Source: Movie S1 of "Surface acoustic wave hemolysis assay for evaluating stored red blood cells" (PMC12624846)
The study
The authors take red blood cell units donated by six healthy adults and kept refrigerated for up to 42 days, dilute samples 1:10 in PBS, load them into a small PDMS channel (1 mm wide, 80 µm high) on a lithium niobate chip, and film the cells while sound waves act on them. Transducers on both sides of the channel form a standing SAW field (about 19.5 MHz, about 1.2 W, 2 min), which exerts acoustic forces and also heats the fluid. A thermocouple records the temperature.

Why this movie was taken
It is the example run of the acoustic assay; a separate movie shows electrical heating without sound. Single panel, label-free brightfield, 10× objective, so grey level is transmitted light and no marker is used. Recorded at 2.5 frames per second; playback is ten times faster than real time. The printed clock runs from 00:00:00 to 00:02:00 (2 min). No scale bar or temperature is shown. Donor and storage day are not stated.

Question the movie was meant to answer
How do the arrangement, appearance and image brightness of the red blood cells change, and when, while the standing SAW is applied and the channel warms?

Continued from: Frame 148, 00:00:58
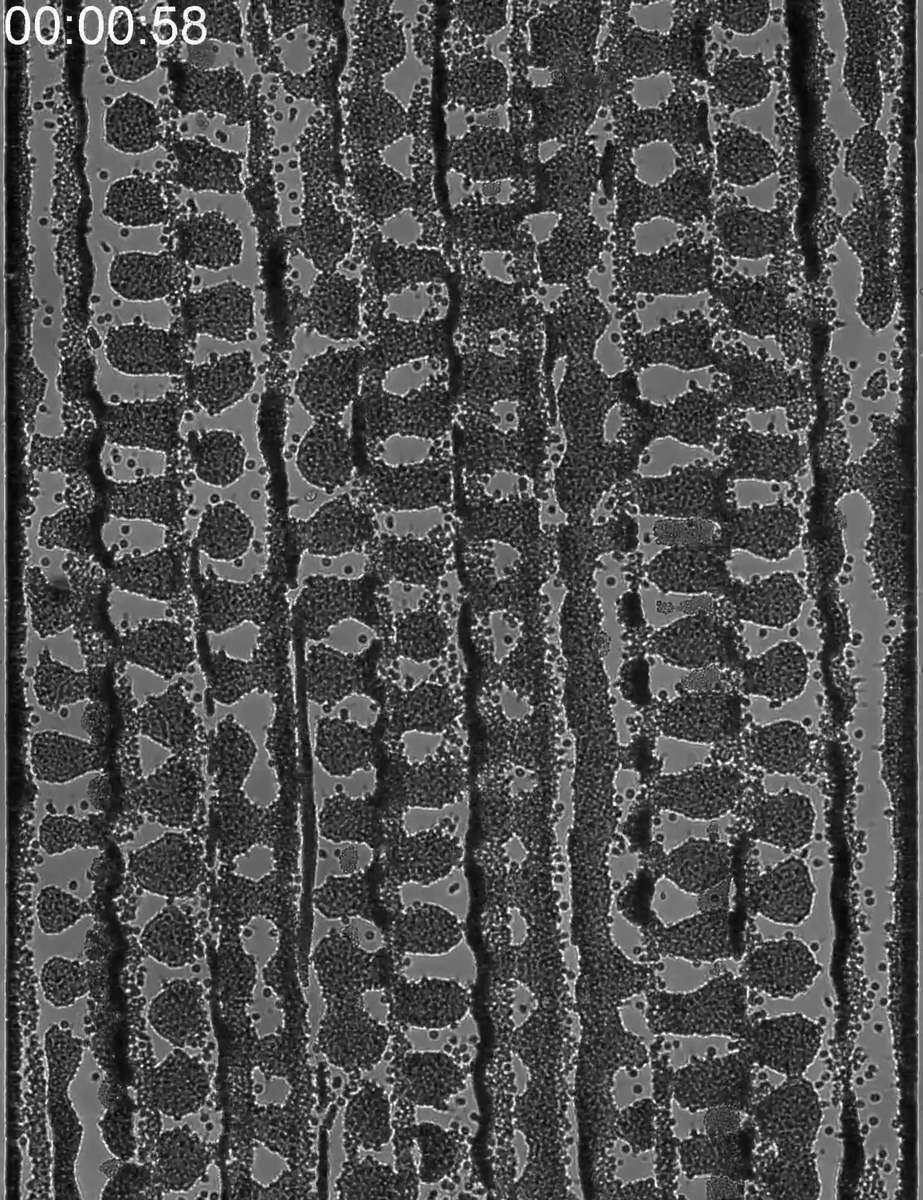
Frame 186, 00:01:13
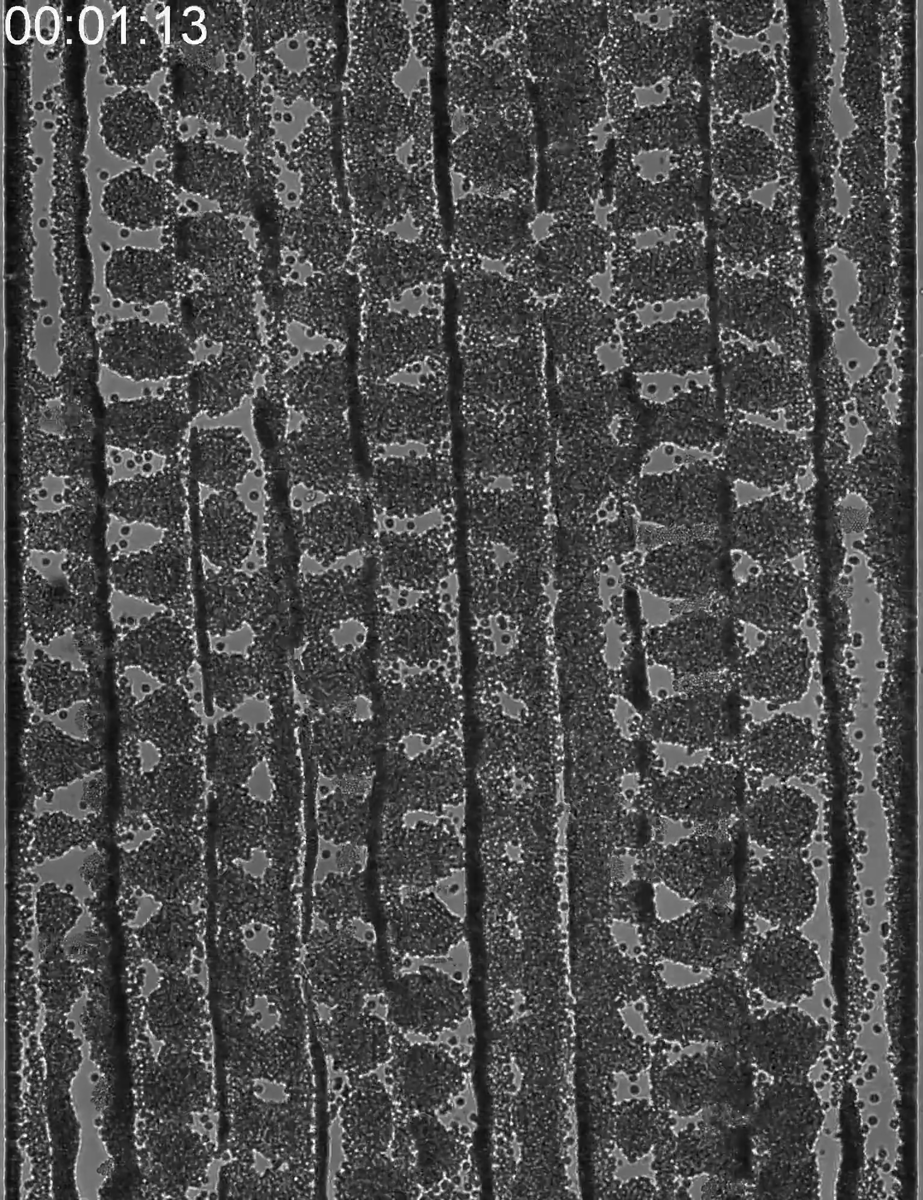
The red cells are losing their axial clumping while lateral trapping holds. Little changes until about clock 63. From about 66, clumps and rungs spread into the saline gaps, and many gaps shrink to small holes, most clearly in the central bands; the axial rhythm loses about a quarter of its strength by the end. Dark columns meanwhile straighten, and several lengthen or appear as thin, continuous lines. Some beads right of centre give way to one longer segment. The earlier trend of stacks losing ground therefore no longer holds generally, although the column left of centre continues to thin.

The acoustic balance has probably shifted, with axial traps weakening relative to lateral ones. Warming, which alters sound speed and cell–saline contrast, could do this, as could changing streaming. Cells leaving other heights may supply the extra coverage.

The field darkens as cells cover more of it, while the remaining gaps look similar, so widespread haemoglobin loss is still not evident. The rafts look more coarsely speckled. Isolated cells keep the compact shape and width they already had, so looser packing or focus is a likelier reason than a new round of shape change.

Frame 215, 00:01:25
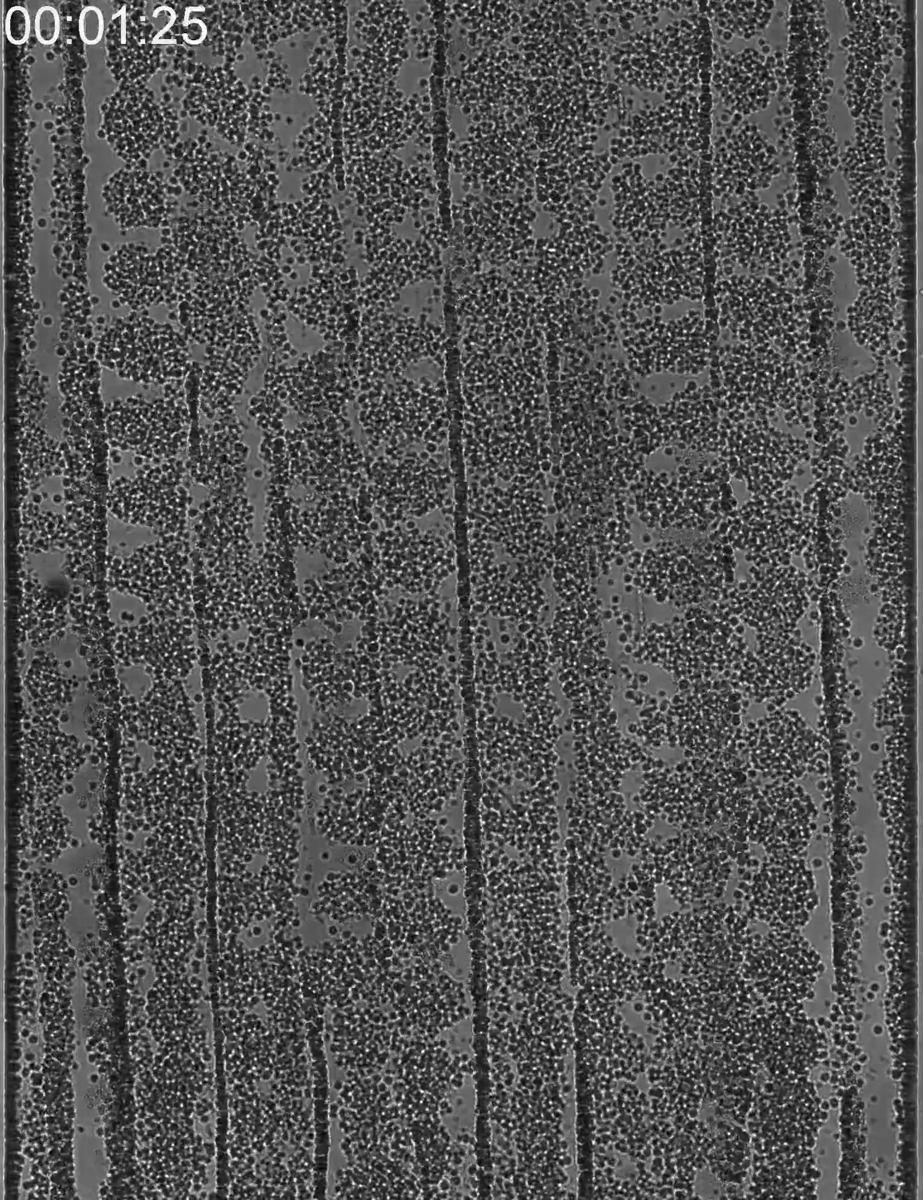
The red cells are now beginning to lyse. From about clock 79 the open saline darkens, by roughly a tenth by the end, while the material outside the channel shows no matching fall. Over the last three seconds some isolated cells, already compact and round, fade from dark bodies to pale outlines. Together these fit haemoglobin escaping into the saline, first from the most fragile cells. A lamp change cannot explain it, and focus drift would not selectively empty single cells.

The rafts coarsen from about clock 77, and over the last four to six seconds they resolve into separate, compact dark bodies with saline between them. Many clumps keep their outlines while gaps open inside. Loss of overlapping cells and looser packing could do this, and shrinkage or further rounding of raft cells may add to it. The near-simultaneous change favours warming, though no temperature is shown.

Acoustic hold also seems weaker: the beads right of centre disperse and dark columns thin to narrow, granular files, although the main nodal lines persist. Lysis within the stacks may contribute. Most cells still stay dark, so this is the onset rather than the bulk of haemoglobin loss.

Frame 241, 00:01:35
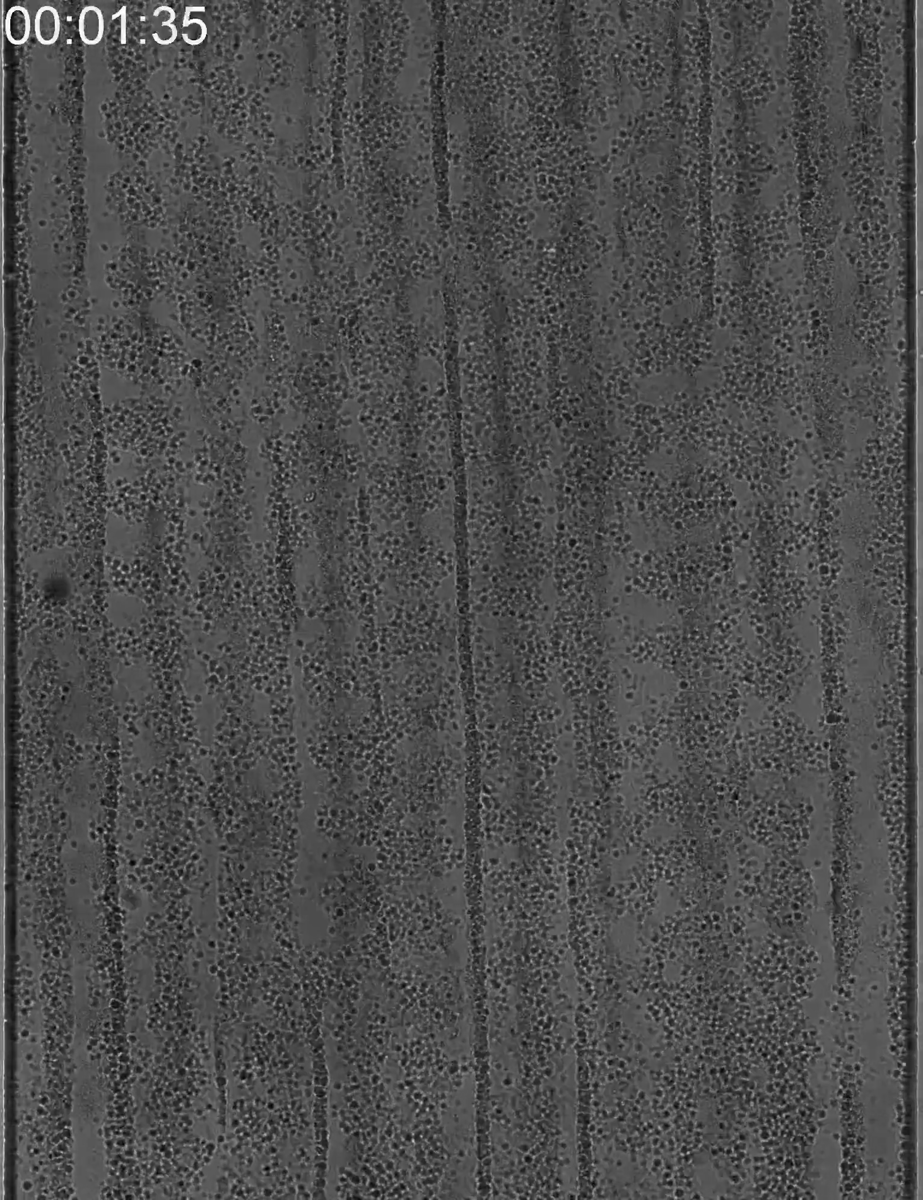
The red cells are now probably lysing en masse, spilling haemoglobin into the saline. Cell after cell fades from a dark body to a pale outline or disappears, while the open lanes darken by about a further seventh. This pairing fits haemoglobin evening out across leaky membranes. A lamp change alone would not thin out the cells, and no matching dimming occurs outside the channel.

The loss is fastest over about clock 86–93. Cell contrast falls halfway by about clock 89.5 at the upper end of the view and 91.5 at the lower end, a lag of only about two seconds, perhaps because it is cooler there. Neighbours differ more: isolated cells fade at times spread over roughly ten seconds, as expected if cells vary in fragility. Heat-weakened membranes are the likely cause. In the companion run heated electrically without sound, cell contrast also collapses within about ten seconds as the fluid darkens, so sound is not needed for this step.

The clumps dissolve and most dark columns thin or break, but a central file persists. From about clock 94, blurred streaks sharpen roughly 100 µm apart, so lateral trapping probably still gathers cells, ghosts or fragments at another height.

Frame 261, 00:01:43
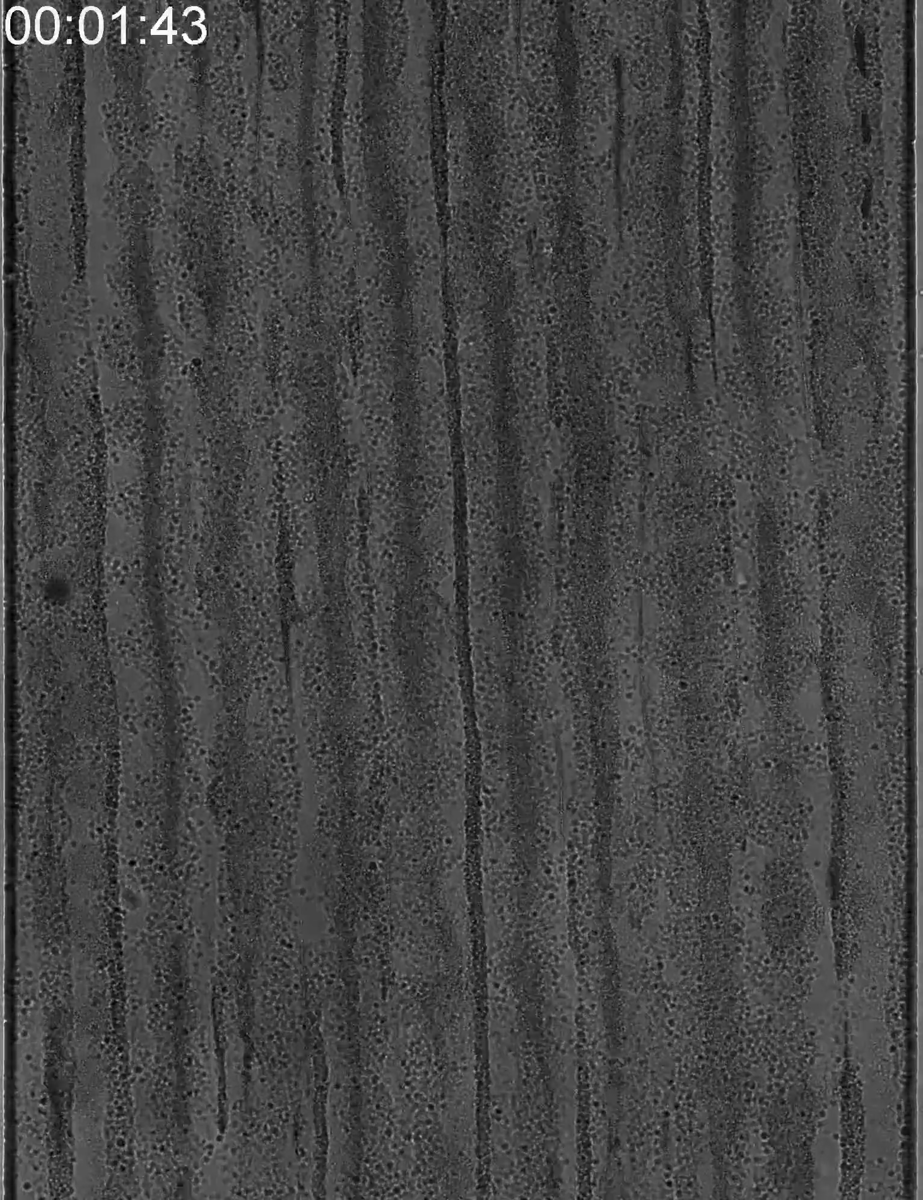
The red cells are completing their lysis, and the sound field now seems to be sorting what is left. More bodies fade to small, pale outlines, including those at the lower end of the view, which now match the rest after lagging by only a few seconds. The clumps give way to a finer grain, probably ghosts, fragments and a minority of surviving cells.

Meanwhile, the blurred streaks darken and lengthen steadily, becoming nearly continuous from about clock 99. They lie roughly 100 µm apart, between the sharper files, so lateral trapping clearly still acts, with material probably collecting at another height. Particles such as ghosts, fragments or protein aggregates are likelier than dissolved haemoglobin. Sound can push fluids of different acoustic impedance, but simulations of standing SAW find no stable arrangement of such layers because streaming mixes them (PMC13028610).

The central file becomes darker, smoother and slightly kinked, and thin threads and short dark segments appear nearby. Heat-damaged membranes sticking together, perhaps with denatured haemoglobin, could explain this, as could tighter packing. The overall darkening fits released haemoglobin plus light scattered by debris.

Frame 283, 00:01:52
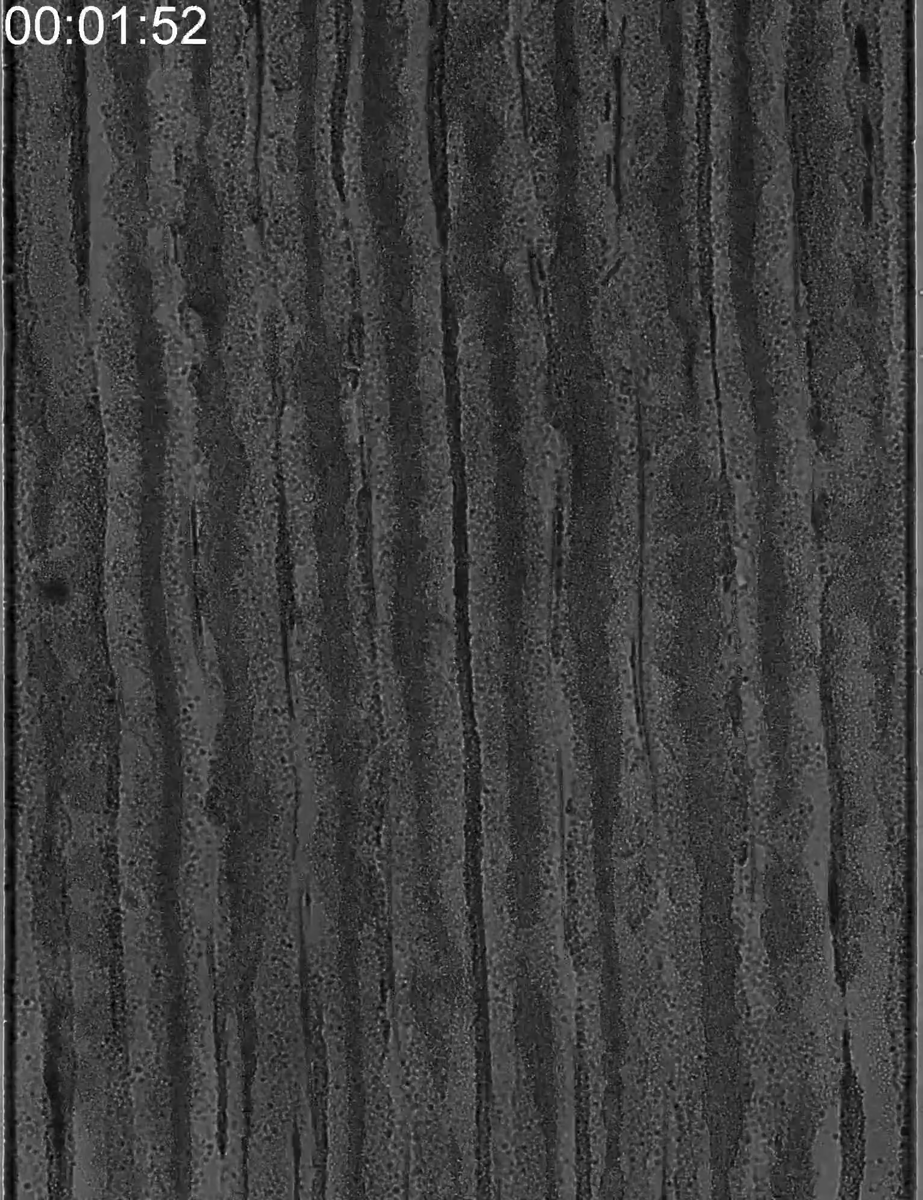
The sound field is now separating the products of lysis into two populations, while the last intact-looking red cells become scarce. Dark bodies keep fading to fine grain, fastest over about clock 105–109, and little cell-like contrast remains.

The blurred streaks widen into continuous, fine-grained bands with uneven edges. Between many of them, thin, dark threads lengthen and multiply, most clearly from about clock 108. The threads and the persistent central file recur about every 100 µm, so they probably lie on nodal lines, with heat-damaged membranes and denatured haemoglobin sticking together there. The bands between them may hold ghosts and small fragments at another height, or at antinodes if emptied, lipid-rich particles now respond differently to sound.

The lanes hardly darken further while the bands do, so the contrast now mostly reflects sorting rather than fresh, even release.

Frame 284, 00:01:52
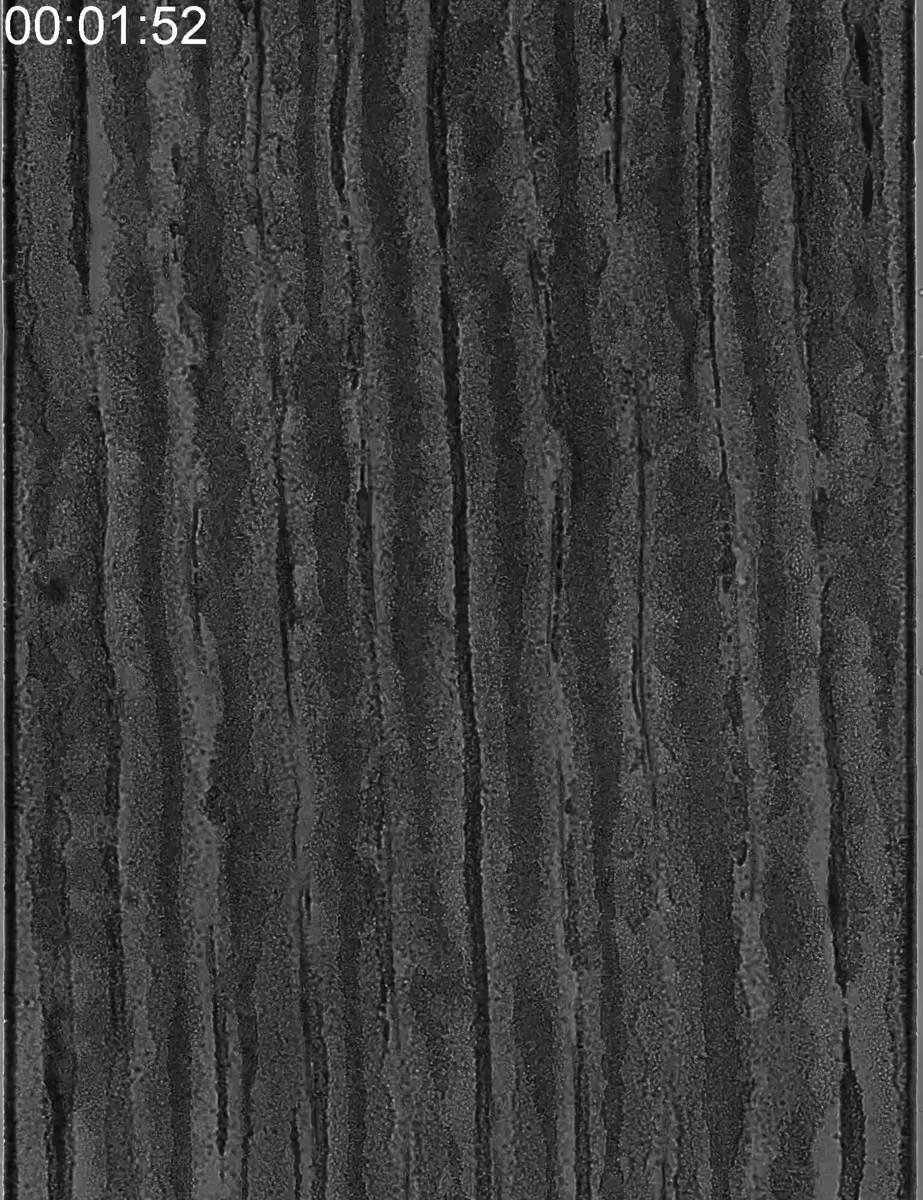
The lysed red-cell material keeps its arrangement across this single 0.4-second step: the fine-grained bands, the dark threads and the central file all stay in place. Nearly everywhere, however, the small dark bodies give way to a finer, brighter grain. This is probably a focus shift rather than a last burst of lysis, because the fixed speck fades and the wall edges change at the same moment. What caused the shift is unknown; refocusing, or a sudden change in chip heating or power, could do it.

The shift still offers a clue. Bodies that turn from dark to bright with focus are seen mainly by refraction, as expected of pale ghosts and fragments, although intact cells can do this too. The threads and central file stay dark, which fits dense, absorbing aggregates of membrane and haemoglobin.

The lateral pattern cannot show whether sound is still on, since particles would barely drift in 0.4 seconds.

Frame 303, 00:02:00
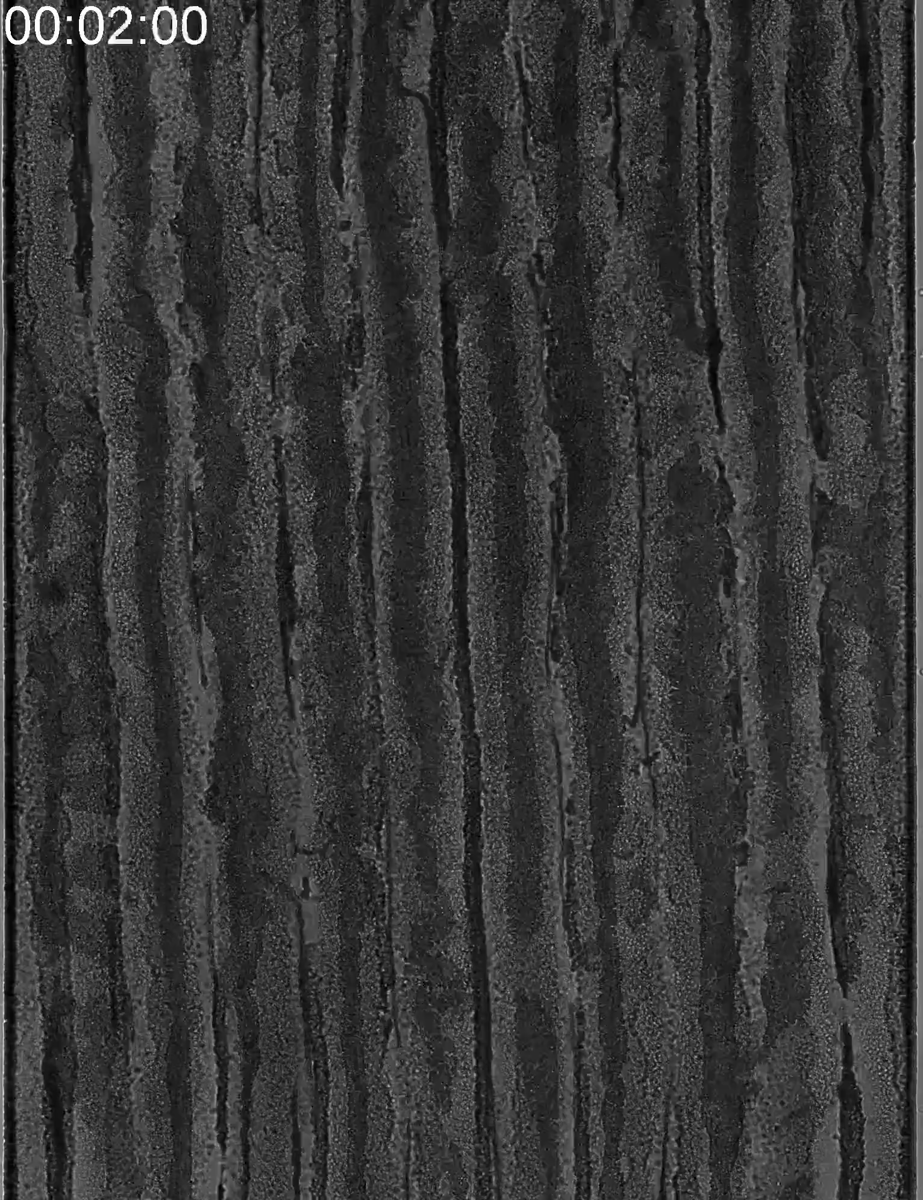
The lysed red-cell material is now behaving less like a suspension and more like a soft, sticky solid. Over these last eight seconds the main bands barely move, but the dark threads bend, fuse and grow side arms. A hook forms beside the upper central file from about clock 115. Separate beads near one side wall join into a continuous thread, and another thread kinks toward a neighbouring dark band and thickens into a knot by about clock 119. Dissolved haemoglobin would smear out, so these cohesive strands support heat-damaged membranes and denatured protein sticking together, although their composition cannot be seen.

The remodelling shows that sound, streaming or both still move material; the stable bands alone could partly reflect adhesion. The bright grain persists, so the earlier focus change was lasting, and fresh lysis cannot be followed through it. The field darkens by about a tenth, mainly outside the brightest lanes. Continued sorting may contribute, but so may protein turning cloudy as it aggregates, since the electrically heated run without sound also keeps darkening after its cells have faded. The run ends without intact-looking cells returning, consistent with irreversible damage.

